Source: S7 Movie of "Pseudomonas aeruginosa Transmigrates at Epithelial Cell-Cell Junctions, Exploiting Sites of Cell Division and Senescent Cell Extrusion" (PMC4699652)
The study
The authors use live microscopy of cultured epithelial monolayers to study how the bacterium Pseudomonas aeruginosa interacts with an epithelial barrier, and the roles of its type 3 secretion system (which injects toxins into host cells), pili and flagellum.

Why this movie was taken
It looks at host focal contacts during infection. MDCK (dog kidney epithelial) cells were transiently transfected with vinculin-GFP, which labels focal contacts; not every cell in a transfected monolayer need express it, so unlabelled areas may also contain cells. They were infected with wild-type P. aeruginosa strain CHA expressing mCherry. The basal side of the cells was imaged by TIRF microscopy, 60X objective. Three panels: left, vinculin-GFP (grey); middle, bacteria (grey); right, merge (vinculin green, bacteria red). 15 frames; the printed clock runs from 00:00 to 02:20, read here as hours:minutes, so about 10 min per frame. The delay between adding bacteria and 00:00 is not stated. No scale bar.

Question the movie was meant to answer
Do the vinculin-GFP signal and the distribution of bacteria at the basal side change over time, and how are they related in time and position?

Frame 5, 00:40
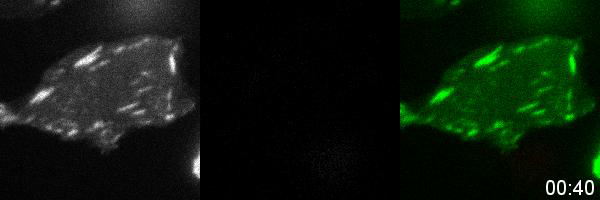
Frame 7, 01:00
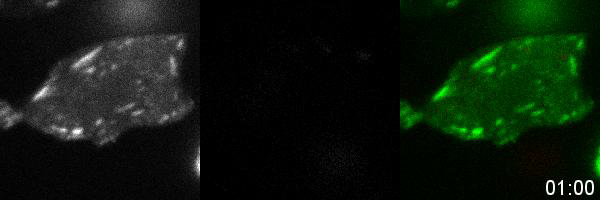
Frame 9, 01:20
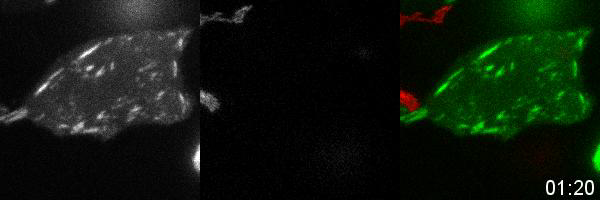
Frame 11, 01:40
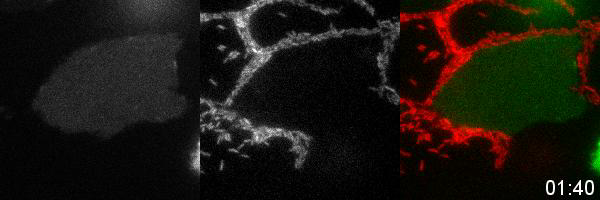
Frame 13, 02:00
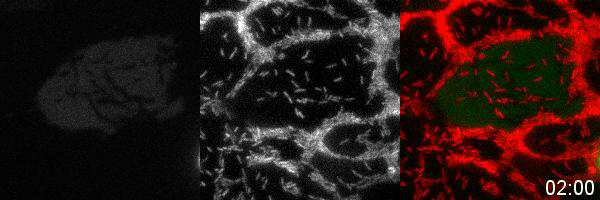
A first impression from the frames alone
Switch-like contact collapse reaches beyond the bacteria, while contacts beside the dense column survive. Seen: after 80 min of turnover with little net loss, most contacts vanish in one 10 min step. At 01:30 interior and lower-left contacts are gone where few or no basal bacteria lie, while two shortened contacts remain on the upper-left margin beside the dense bacterial band, and right-side contacts remain far from it. Established: injected ExoS/ExoT can inactivate Rho GTPases, and focal adhesions depend on tension. Inference: intoxication or loss of tension may cross a threshold and spread inside the cell from the first-reached end, with stability differing between individual contacts. Unseen apical bacteria are an alternative.

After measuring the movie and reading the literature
Cell anchors vanish before bacteria get underneath
In one infected cell, most of the anchors holding it to the surface were lost within about ten minutes, from the side the bacteria reached first, while the bacteria were still around its border and not yet underneath.

Limits first: this is one cell, the spatial pattern sits in one 10 min step, and no toxin mutant, tension readout or apical view exists in these files. The one replication test available, fibre by fibre in the actin movie S6, gave no significant gradient (rho 0.27-0.32, p 0.10-0.17).

A cultured kidney cell grips its surface through focal contacts, marked by vinculin-GFP. For 80 minutes this cell remodelled them with little net loss (2636 to 2327 px). Contact area then fell to 886 px in one 10 min step and 109 px in the next. In the first of these, 28 of 44 contacts were essentially gone, against 5 of 46 the step before. Drift, repeated frames, bleed-through and bleaching do not explain it.

At 01:30 no bacterial pixel lay deeper than 8 px under the cell; bacteria lined 77% of its upper-left border and 1% of the right. Yet 20 of 20 left-side contacts had lost over half their signal, against 1 of 8 on the right. Among rim contacts retention rose from left to right (rho 0.93), and none of the eight earlier steps showed this. By the next step no gradient was left.

Interior contacts went first: 22 of 23 fell below half, against 9 of 18 at the rim. This is weaker evidence than it looks. Two of eight earlier steps also show faster interior turnover, and the mid-cell difference fades at 4 of 9 segmentation settings. The two contacts "surviving" beside the dense band are remnants keeping 19-34% of their signal; right-rim contacts keep about 72%. They do not show that contacts near bacteria are spared.

The best reading is injection from the bordering bacteria with effects reaching well beyond them. Cause and mechanism are inferred. A switch or threshold is not shown, since one intermediate frame also fits ordinary decay.

The source paper already states the core: contacts vanish before bacteria move beneath, suggesting injection from cell edges. Fig 4B prints this mid-collapse frame; Fig 3 maps injection only by whole cell; S3 Fig shows bacterial imprints. ExoT's disruption of focal adhesions is known. Location effects under Rho-kinase inhibition conflict: central fibres need it, yet another study found central contacts the more stable. What remains new is a measured order of loss in one cell. Testing it needs vinculin imaged every 30-60 s in many cells, with toxin-deficient strains and apical bacteria in view.

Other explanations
1. Purely local action by each neighbouring bacterium (10%). Against: frame-10 bacterial distance did not predict loss; 10 of 12 contacts 30-60 px away were lost. A lag weakens this test.

2. Unseen apical or lateral bacteria (12%). For: TIRF cannot see them, and a faint out-of-focus red patch sits near x 160, y 53. Against: it lies on the right, where rim contacts persisted; the paper says apical aggregates do not match transmigration sites.

3. Lifting, focus or bleaching (3%). Against: diffuse signal fell 10-20% while contact signal fell 66%. S3 Fig shows lifting as dark bacterial imprints; such imprints appear in this cell only later, by frame 12-13.

4. Retraction of the left tail as a mechanical trigger (5%). The tail vanished in the same step; not separable at 10 min sampling.

Not exclusive: ordinary faster interior turnover could give the interior-first order. It is supported by 2 of 8 earlier steps. Larger contacts taking longer may contribute to the upper-left remnants, but area did not predict retention (p 0.32) and a 241 px lower-left contact kept 0.12.

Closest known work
PMC4699652 (source, opened; nearest): same cell, same order of events, same inference of injection from the edge. Left as new: only the contact-by-contact measurement and the left-to-right order in one step of one cell.

PMC4447348 (opened in passages): ExoT disrupts focal adhesion sites through Crk in HeLa cells. Same outcome; no order of loss or bacterial position in the passages read.

PMC3953407 (opened in passages, same group): states that ExoS/ExoT lead to actin dismantling and focal adhesion loss.

PMC5694213 (opened in passages): central stress fibres need Rho-kinase, peripheral ones mainly MLCK. Same direction as interior-first loss; drug, fibroblasts.

PMC5795008 (opened): uneven, sometimes partial contact loss after ROCK inhibition, but the opposite order: peripheral contacts lost almost entirely, central ones rather stable.

PMC6639384 (opened in passages): contact protein dynamics depend on distance from the cell edge; no toxin.

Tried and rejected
Nearness to frame-10 bacteria (rho 0.22, p 0.16) and contact area (p 0.32) as predictors of loss. Drift, bleaching, repeated frames, bleed-through. My earlier claim that interior-first loss was absent before collapse was based on one step; testing all steps showed it in 2 of 8. My earlier claim of a partial S6 repeat of the gradient did not survive a per-fibre test. A threshold cannot be tested with one intermediate frame. The first script failed on an import. None of the ten literature searches returned a title or abstract about contact-by-contact loss order during Pseudomonas infection.

